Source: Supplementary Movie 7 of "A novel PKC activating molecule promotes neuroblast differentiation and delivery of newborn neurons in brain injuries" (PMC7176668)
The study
The authors study EOF2, a plant-derived diterpene that activates protein kinase C (PKC), and test in cultured cells and injured mouse brain what it does to growth factor release and to the formation of new neurons.

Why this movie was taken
It belongs to the live-imaging tests of TGFα release, which compare vehicle, EOF2 and PMA, a general PKC activator. According to the text, this movie is the PMA condition (5 µM). Serum-starved human HEK293T cells express mCherry-TGFα-GFP, with mCherry in the N-terminal, extracellular part and GFP at the C-terminal end. Each frame is a single ratio image (mCherry divided by GFP, background subtracted) in pseudocolour, running from red (taken to be high ratio) to blue (low ratio); loss of the mCherry-carrying ectodomain from the cell would lower the ratio. Widefield inverted microscope, 40x air objective, one image per minute, treatment about 180 min. No clock or scale bar is visible in the frames supplied; whether frames before PMA addition are included is not stated.

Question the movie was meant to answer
Does the mCherry/GFP ratio of the cell change over time with PMA, and if so, how and where?

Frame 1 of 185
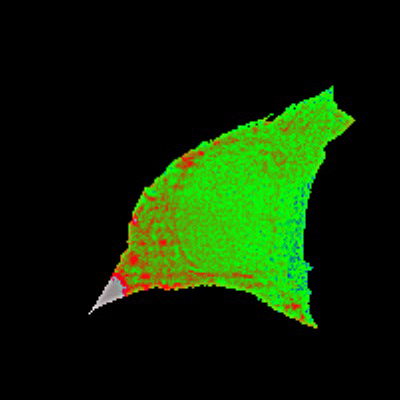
This HEK293T cell carries pro-TGFα as a membrane-spanning precursor, with mCherry on the extracellular (or vesicle-luminal) part and GFP on the cytosolic tail. An intact precursor keeps both tags together. When a protease cuts the ectodomain near the membrane, the growth factor leaves with mCherry while GFP stays behind, so the local ratio falls. In other cells, PMA mimics diacylglycerol, activates classical and novel PKCs, and promotes shedding mainly through ADAM17; PKC can also drive vesicle exocytosis, bringing more precursor to the surface. Serum starvation should keep basal signalling low, making a PMA response easier to see.

At the start, the cell is well spread and anchored by tapered corners, and its mostly intermediate ratio suggests that much of the reporter still carries both tags, though without calibration the intact fraction is unknown. Higher-ratio puncta gather on one side of a smooth, rounded central region, probably the nucleus, and near some margins. They may be secretory vesicles rich in intact precursor, or acidic endolysosomes where GFP dims more than mCherry. One corner has an extreme, apparently off-scale ratio, while the opposite concave margin is low; weak signal or channel misalignment could exaggerate both. PMA may already be present, so this is not a certain untreated baseline.

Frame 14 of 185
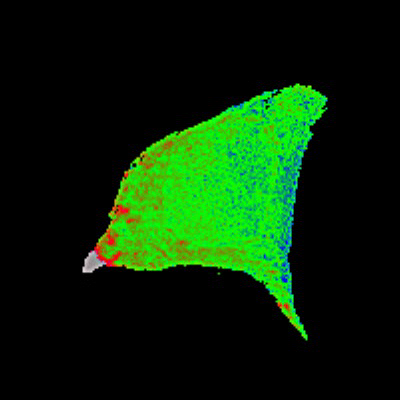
The cell's mCherry/GFP ratio drifts down over these 13 minutes, as expected if ectodomain carrying mCherry is leaving while the GFP tail remains. The fall is gradual and uneven: low-ratio signal at the concave margin spreads inward over the probable nuclear region, clearly by about frame 7, and then changes little through frame 14. Signal there probably comes largely from membrane above and below the nucleus, so cleavage at the cell surface could produce it. In other cells, PMA induces ADAM17-dependent shedding within minutes, so the speed fits, but mCherry bleaching or a focus change could also contribute.

High-ratio puncta become fewer and fainter, persisting mainly beside the off-scale corner. Their precursor may have been delivered to the surface and cut, though no fusion event is resolved. The cell also remodels its adhesions: the off-scale corner shortens, the broad opposite end retracts, and the lower process lengthens into a thin tail, perhaps through PKC effects on actin or ordinary motility.

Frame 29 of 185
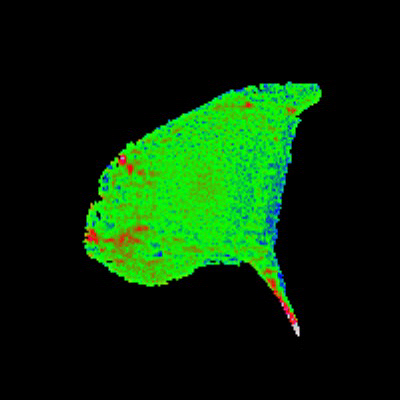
The cell reshapes its periphery while its overall mCherry/GFP ratio stays about level, so net ectodomain loss is not progressing measurably. The low-ratio zone over the probable nucleus recovers by frames 15-16 and stays up through 29. Cleavage may be balanced by delivery of intact precursor, or the earlier dip was partly focus or optical drift.

Frame 23 alone turns sharply polarised, high on one flank and very low along the concave margin, then reverts a minute later. No protein redistribution is likely to come and go that fast, so the two channels were probably displaced; a smaller offset could explain part of the flank-to-flank difference in other frames, and the two-sided tail.

The once off-scale corner thins by frame 19, rounds, regains a spike at 21-22, then settles as a lobed edge. A new lobe swells from the neighbouring lower margin from about frame 21 and persists, with an intermediate ratio suggesting membrane still carrying both tags. PKC-driven actin remodelling is plausible, but ordinary motility could do this.

High-ratio puncta rebrighten near that edge, so my earlier suggestion that they were being used up looks premature.

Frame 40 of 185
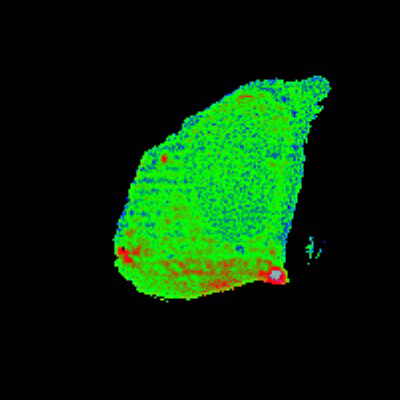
The cell pulls in its thin tail while pushing its lower margin outward. The tail shortens and thickens from the start of the interval, ending as a rounded knob, and the bay between it and the lower lobe fills after about frame 35. Release of an adhesion followed by actomyosin contraction probably drives this, with PKC a possible but unproven trigger.

The reporter becomes more regionally divided. The ratio over the probable nucleus dips again from about frame 35, consistent with renewed ectodomain loss, while a high-ratio patch at the lower margin broadens into a band by frame 40. That band may hold vesicles or membrane carrying intact precursor, or acidic compartments with dimmed GFP; rising ratio there is not evidence of shedding. Puncta on the opposite side from the concave margin keep changing position, suggesting continued trafficking.

The knob is high all round, with an off-scale core, so channel offset alone no longer explains the tail's high ratio.

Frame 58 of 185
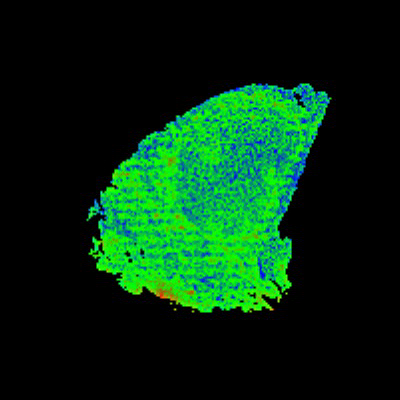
The cell's mCherry/GFP ratio falls more broadly than before, consistent with net loss of the TGFα ectodomain. The off-scale knob is gone by frame 41 and the high-ratio band at the lower margin fades by 43-44, but that band returns at 45, narrows to a bright patch toward the spreading side at 48-54, and shrinks by 58. Puncta regroup near the spreading side at frame 46, then mostly fade, while the zone over the probable nucleus drops from about frame 44 and stays low. Precursor-rich vesicles may be emptying to the surface, where ADAM17 could cut their cargo, but no fusion is resolved, the band's return argues against simple emptying, and mCherry bleaching would also lower the ratio.

The cell meanwhile spreads, probably by actin-driven lamellae. By frame 48 a lobe extends on the side where the puncta had gathered, with low ratio at first, and by frame 52 a separate-looking patch beside the concave margin joins the cell body. That patch was probably already attached by membrane too thin to register; the ragged gaps likely reflect weak signal too. Ratio loss is therefore uneven along the margin.

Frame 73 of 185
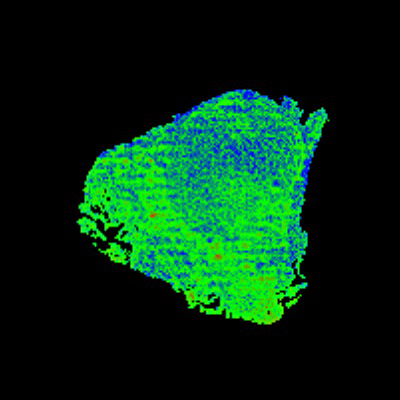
The cell's mCherry/GFP ratio keeps falling slowly, consistent with continued net ectodomain loss, beneath frame-to-frame swings. The whole cell jumps up and down between consecutive minutes, with a low frame at 62 and high ones at 63, 65 and 73. Cleavage followed by resupply of intact precursor across a whole cell within a minute is unlikely, so these swings are probably focus or exposure, and the partly recovered look at frame 73 should not be taken as new precursor. The last high patch at the lower margin shrinks and is nearly gone by 68-71, as that edge retracts; a trace reappears at 72.

High-ratio puncta persist, so my suggestion that these vesicles were emptying looks weak. Several line up beside the nucleus at frames 59-65, then only one or two stand out, which suits trafficking secretory vesicles or acidic endolysosomes.

The cell reshapes toward a triangle: the lobe opposite the concave margin advances and rounds, the margin below it draws in, and the concave side fills out. This probably reflects local actin protrusion balanced by contraction; the gaps beneath the lobe suggest very thin membrane.

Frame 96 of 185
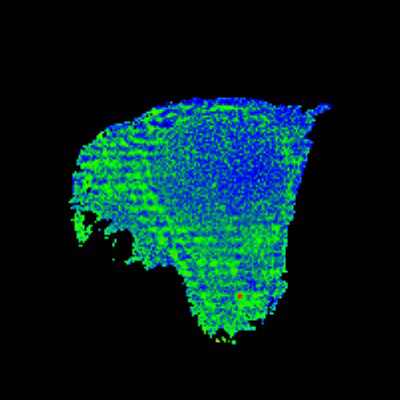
The cell's mCherry/GFP ratio ends lower, with the clearest drop over the probable nucleus and toward the concave margin, consistent with further net loss of the TGFα ectodomain. The path matters: nearly the whole cell is low at frames 75, 77 and 79 but higher in the minutes between and at 80-82, then it declines smoothly from 83. Replacing cleaved precursor across the cell within a minute is unlikely, so those swings are probably focus or exposure; the steady fall afterward fits ADAM17-type shedding better, though mCherry bleaching could add to it.

High-ratio puncta stand out beside the nucleus at frames 80-89, then fade, and one lies in the lower process at 94-96. They probably mark moving vesicles, but one-to-one tracking is not possible. A high patch sits at the tip of the lower margin at 78-81, then fades by about 86.

The cell also narrows its lower end into a blunt process, while the bay beside it deepens as the thin, gappy membrane there withdraws, probably through contraction alongside protrusion.

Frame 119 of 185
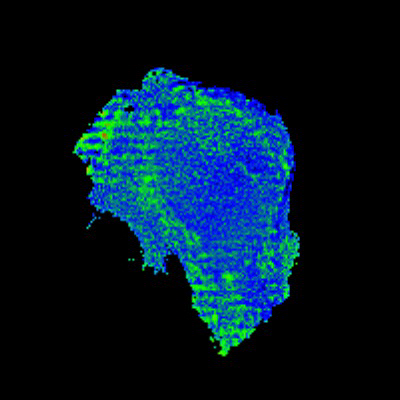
The cell's mCherry/GFP ratio falls further over the first ten minutes, then levels off, suggesting net loss of the TGFα ectodomain that slows. Most of the drop is complete by about frame 105. Brief whole-cell swings, low at 102-103 and high at 108 and 116, are too quick to read as biology. The low-ratio zone reaches from the probable nucleus into the lower process at 112-115, and the process has begun to recover by 119. ADAM17-type shedding fits, with mCherry bleaching as an alternative, though steady bleaching would not by itself pause. A higher-ratio arc bordering the nuclear zone, visible from 102 and clear to about 117, may be perinuclear ER or Golgi holding precursor that proteases have not reached.

The cell also reorganises its edge. The formerly concave margin loses its spiked corner after 105 and bulges outward, probably as an adhesion releases, and a small lobe appears below it. By 119 the lower process tapers and a new lobe emerges on the upper edge.

Isolated high-ratio puncta still come and go. The parallel bands beside the nucleus are probably a camera or video effect, so some earlier "lined-up puncta" may not have been vesicles.

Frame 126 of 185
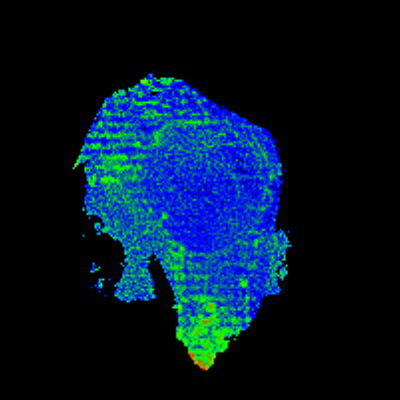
The cell now separates its TGFα reporter by region. The ratio over the probable nucleus ends slightly lower, apart from a one-frame dip at 122, fitting further ectodomain loss by ADAM17-type cleavage or mCherry bleaching. The lower process instead rises: single high-ratio puncta appear at frames 120-123, one of them off scale at 123, and from 124 to 126 its tip stays well above the rest of the cell, with spots near the top of the scale. Vesicles carrying intact precursor may be collecting at this tip, but acidic endolysosomes with dimmed GFP would look the same, and neither reading shows release there. Simple whole-cell bleaching cannot explain opposite local trends.

The cell also sends a projection into the bay beside the process. It is narrow until 123, then fans into a low-ratio foot by 124-126, probably through actin-driven spreading on a new adhesion. Meanwhile the new upper lobe merges into the margin and the neighbouring upper edge flattens inward, suggesting local retraction.

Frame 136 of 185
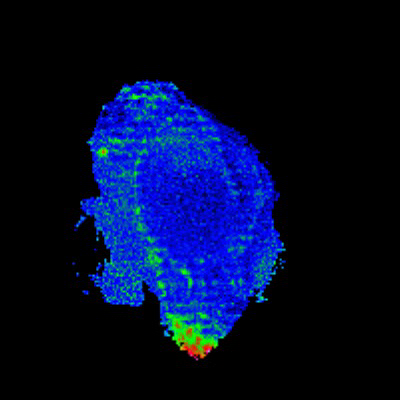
The cell's TGFα reporter becomes more sharply divided: the mCherry/GFP ratio drifts down across most of the body while the process tip climbs off scale. Over the probable nucleus the drift is gradual from 126 to 135, fitting further ectodomain loss by ADAM17-type cleavage, though bleaching could add to it. The much darker nuclear zone and upper flank at frame 136 arrive within one minute, too abrupt to credit to shedding without later support. In the process, the high-ratio zone shrinks toward the tip, which eases at 129-133 before rising at 134-136, so the accumulation I described at 126 was not steady. Vesicles holding uncut precursor may be crowding there, or acidic compartments may be dimming GFP; weak signal at the edge could exaggerate the peak. A thin higher-ratio rim remains beside the nucleus, perhaps ER or Golgi.

The foot in the bay sends out a side arm at 127-132, withdraws it by 133-134, and broadens against the cell body, as if probing for adhesion. The process shortens slightly and the bay grows shallower, probably through actomyosin contraction with local spreading.

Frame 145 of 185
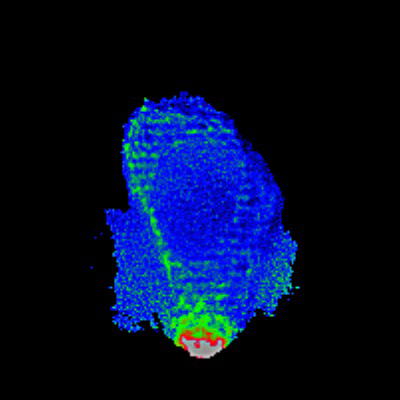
The cell concentrates its high mCherry/GFP signal at the process tip, while the body stays low without a clear further fall. The tip is off scale throughout, and by 142-145 the scattered peaks have become one solid cap as the process blunts. The retracting knob at frame 40 looked similar, so contraction may crowd vesicles holding uncut precursor, or acidic endolysosomes with dimmed GFP, into such ends; a very weak GFP signal could also inflate the ratio. This is not local ectodomain loss, which would lower it. Over the probable nucleus the ratio is level, returning at 137 to its value before frame 136 and dropping again only in single frames at 140 and 144. Those one-minute dips are probably focus or exposure, so net shedding is not measurably advancing.

The cell also pulls in its upper end and flank, leaving the thin side lamella jutting out, while the bay beside the process nearly closes by 145, probably through contraction alongside local spreading. The rim I assigned to ER or Golgi sharpens into a straight line where the lamella meets the thicker body, so a membrane fold or channel offset at that step now seems as likely.

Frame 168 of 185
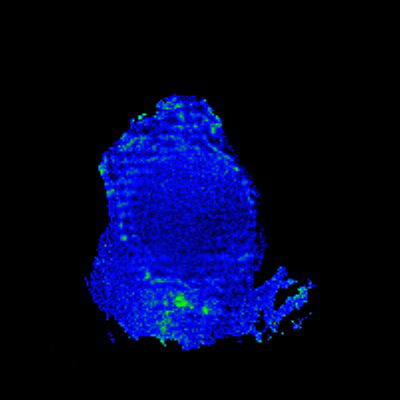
The cell disperses the high-ratio cap at its process tip while its whole-body mCherry/GFP ratio ends lower, consistent with further net loss of the TGFα ectodomain. The solid cap breaks up at 146-147, smaller off-scale patches flicker at the tip to about 156, and moderately high patches spread toward the nucleus through 157. By 160 the remaining peak sits inside a new low-ratio edge, and by 168 only a few spots persist. Vesicles with uncut precursor, or acidic endolysosomes, may be redistributing as the tip spreads; exocytosis followed by cleavage is possible but unresolved. Empty gaps within the peak at 153-157 suggest weak signal inflated part of it. A second high patch appears at the opposite, upper end at 157-165, so high-ratio ends are not unique to this process. The region over the probable nucleus falls mainly after 160, with ADAM17-type shedding or mCherry bleaching both plausible.

The process merges with the side lamella into a broad lower margin, probably through actin-driven spreading. The opposite foot thins and splits into strands from about 162, resembling retraction fibres still held by adhesions, while the upper end narrows.

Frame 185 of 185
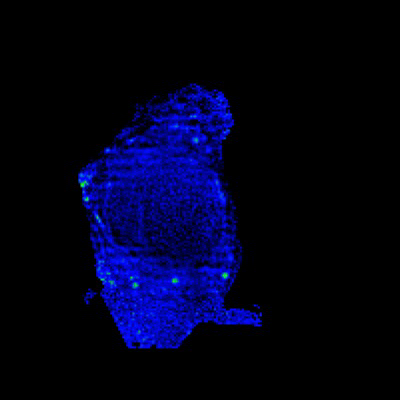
The cell ends the movie with its lowest mCherry/GFP ratio, consistent with continued net loss of the TGFα ectodomain. The decline that steepened after about frame 160 runs on through 185, over the probable nucleus and the rest of the body alike, with only a small one-frame rebound at 180. The cell went from mostly intermediate ratio to near the floor of the scale in about three hours, which fits PMA-induced, ADAM17-type shedding outpacing precursor supply. The late steepening is not what simple mCherry bleaching predicts, since bleaching is usually fastest early; but as mCherry nears background, subtraction errors could exaggerate it.

A high-ratio cluster gathers near the lower margin at frame 171, scatters by 174, and a spot or cluster returns at 177-180. Others light the upper end at 172-175 and again at 180. By 185 only discrete puncta remain, mostly just below the nucleus and along one flank, so some precursor may stay in vesicles beyond protease reach, or these are acidic endolysosomes. Recurring clusters argue against one-time exocytosis.

The strands of the foot loop, then break up from 179, probably as adhesions release. The straight lower border at 185 looks like a mask edge, not retraction.

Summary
Pro-TGFα spans the membrane, with mCherry on its extracellular or luminal part and GFP on its cytosolic tail. In other cells, PMA activates PKC and promotes ADAM17-type cleavage, which releases the ectodomain and leaves GFP behind. Here the HEK293T cell begins at a mostly intermediate mCherry/GFP ratio and ends at its lowest, about three-quarters lower if the display scale is linear, consistent with ectodomain loss outpacing precursor supply.

The decline has phases. A quick small fall over the first 10 min levels off until about 33 min; a long slow fall follows to about 134 min, with a short pause at about 104-119; the ratio is then nearly flat to 157 min; and from about 160 min it falls roughly three to four times faster than during the slow phase. Jumps lasting one or a few frames, as at 62-65, 75-81, 102-103, 136 and 140 min, are probably optical, and frame 23 looks like a displacement between the two channels. High-ratio puncta come and go throughout. A high-ratio cap forms at the process tip from about 124 min, is solid at 142-145, and disperses by 168.

Meanwhile the cell retracts its tail by 40 min, extends lobes and processes, then respreads its lower margin, probably through actin remodelling and adhesion turnover.

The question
Partly answered. Yes, the ratio changes: it falls across nearly the whole cell over about three hours, as frames 1, 40, 96, 136 and 185 show. The fall is slightly deeper over the probable nucleus and weaker in puncta and some margins; the process tip moves the opposite way for a while (124-145). This direction is what PMA-induced TGFα shedding predicts. Bleaching alone looks unlikely: the fall pauses and then steepens, and a cell in a companion movie of equal length (Movie 5, probably the vehicle, though unlabelled here) swings but ends only about 7% below its start. With this TGFα design, vehicle left the ratio unchanged in HEK293T cells [PMC8115324], and with a similar neuregulin reporter a metalloprotease inhibitor blocked the PMA-induced fall [PMC4929465]. Still, no inhibitor is tested in this movie, an untreated baseline is not identified, exposures may differ between movies, and this is one cell. Ratio images also hide whether mCherry fell or GFP rose, and no single release event is resolved.

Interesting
First, discrete puncta keep a higher ratio than their surroundings at 185 min, though below the early peaks. They could be vesicles sheltering uncut precursor, or acidic endolysosomes where GFP dims. I am confident they exist, but not what they are. Rab and LAMP1 markers, bafilomycin and a pH-insensitive tag would help.

Second, high-ratio caps appear in a shortening tail (40 min) and a blunting process (142-145), and the second disperses as the margin spreads. This contrasts with the neuregulin reporter, whose ratio fell especially fast in protrusions after PMA [PMC4929465]. Contraction may crowd vesicles into these ends. My confidence is low to moderate, since weak GFP could inflate the ratio. Inspect the separate channels, and inhibit myosin with blebbistatin.

Third, the lowest ratio lies over the probable nucleus. It may reflect cleaved surface membrane above and below, or a GFP-tagged tail fragment entering the nucleus, as reported for the related HB-EGF [PMC3414754]. This is speculative, and a low central patch also appears in the companion cell whose overall ratio changes little, so it may not mark shedding. Confocal imaging with a nuclear dye, fractionation, and ADAM17 or γ-secretase inhibitors could test it.

